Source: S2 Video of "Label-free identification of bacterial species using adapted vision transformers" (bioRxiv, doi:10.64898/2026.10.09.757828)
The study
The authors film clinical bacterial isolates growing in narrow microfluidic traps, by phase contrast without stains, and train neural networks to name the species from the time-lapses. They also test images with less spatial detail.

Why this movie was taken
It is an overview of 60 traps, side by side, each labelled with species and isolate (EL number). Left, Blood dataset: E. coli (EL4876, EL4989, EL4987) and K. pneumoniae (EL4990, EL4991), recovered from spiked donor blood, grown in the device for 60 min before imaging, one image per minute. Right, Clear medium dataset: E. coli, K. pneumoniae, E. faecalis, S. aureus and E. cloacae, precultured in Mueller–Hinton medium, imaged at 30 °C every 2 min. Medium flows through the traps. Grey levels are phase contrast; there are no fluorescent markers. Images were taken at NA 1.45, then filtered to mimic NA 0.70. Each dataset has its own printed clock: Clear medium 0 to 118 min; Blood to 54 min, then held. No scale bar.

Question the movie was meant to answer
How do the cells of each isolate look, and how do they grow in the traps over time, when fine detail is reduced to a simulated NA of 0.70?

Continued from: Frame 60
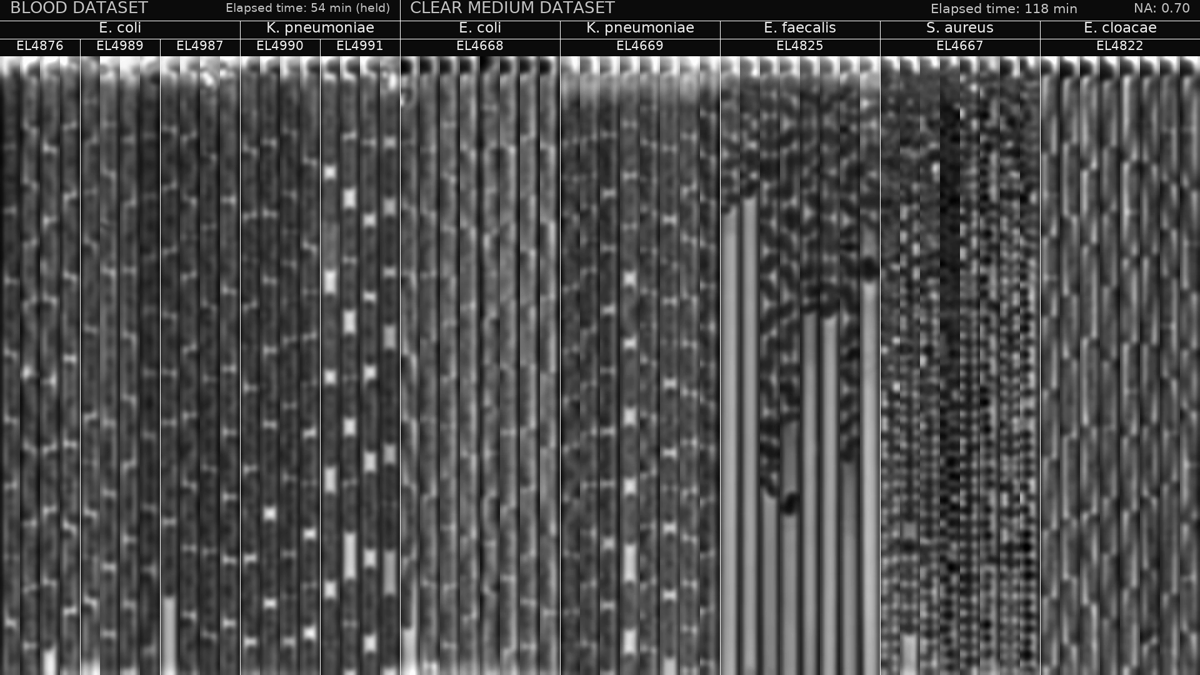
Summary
Each trap holds bacteria against a barrier while medium passes. Rods elongate and divide throughout the column, so front advance scales with column length, and full traps must lose cells at the open end. In blood-derived isolates, all three E. coli and K. pneumoniae EL4990 gained about a third every 8 min, doubling in roughly 19–20 min through 54 min; EL4991 was slightly slower, near 22 min. Most E. coli columns were full by 16 min, and one visibly lost cells at 53–54 min.

In clear medium, E. cloacae grew fastest, doubling in about 20–21 min, which the outward sliding of its cell ends shows even in full traps. K. pneumoniae reached about 22 min and E. coli about 34 min. E. faecalis fronts were slowest, moving only about 1.4- to 2.5-fold farther from the barrier in 118 min. S. aureus columns lengthened unevenly, by arriving cells early on and by jumps too fast for division. From about 60 min, first one pack and then others darkened and lost their beads near the barrier, so new cocci probably crowded together there.

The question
The movie answers largely. At simulated NA 0.70, S. aureus stays beaded away from the crowded barrier end and E. faecalis mottled, while E. coli and K. pneumoniae form smoother columns with bright cell ends, as the 0 and 32 min clear-medium frames show. E. cloacae has a distinctive oblique, later lengthwise, texture. E. coli and K. pneumoniae look alike; growth and gap pattern help separate them in clear medium. In blood, E. coli and EL4990 grow almost equally fast, so rate alone fails there.

Growth is clear for rods throughout, from fronts or internal cell ends, and less so for S. aureus. Each clear-medium species has one isolate. The companion full-resolution movie of the same traps (S1) shows what is lost here: sharp outlines of single cocci and of the paired E. cloacae rods.

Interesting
1. K. pneumoniae EL4991 keeps wide gaps that travel outward with its cells, far more than EL4990. In the last minute many of these gaps widened abruptly while the cells barely lengthened. Related plugs of slightly darker fluid ride ahead of E. faecalis and E. cloacae columns and keep arriving cells at a nearly fixed distance. Trapped fluid or secreted material such as capsule could do this. The spacing is clear, the cause a guess. Capsule staining and an acapsular mutant would test it for EL4991.

2. All three clear-medium rods accelerate. Per 16 min, K. pneumoniae rises from about 1.35- to 1.65-fold, E. coli from 1.3- to 1.4-fold and E. cloacae from just under 1.6- to just over 1.7-fold, levelling off by about 50–65 min. Long columns show it too, and the blood isolates, already 60 min in the device, hold a steady rate from the start. Cells are probably recovering from loading or a change of medium or temperature. I am confident of the acceleration, less of its cause. Tracking single cells after longer preconditioning would test it.

3. E. cloacae changes from short oblique patches at 0 min to long parallel streaks by 96–118 min. The full-resolution movie shows cells two abreast from the start, and the repeat along the trap lengthens about 1.6-fold, most of it in the first 32 min. Longer cells, rather than a new side-by-side arrangement, therefore probably explain most of it. Faster growth could enlarge them; in other work E. coli confined in narrow channels also becomes narrower and longer (PMC5938360). Membrane-stained imaging in traps of different widths would separate these causes.

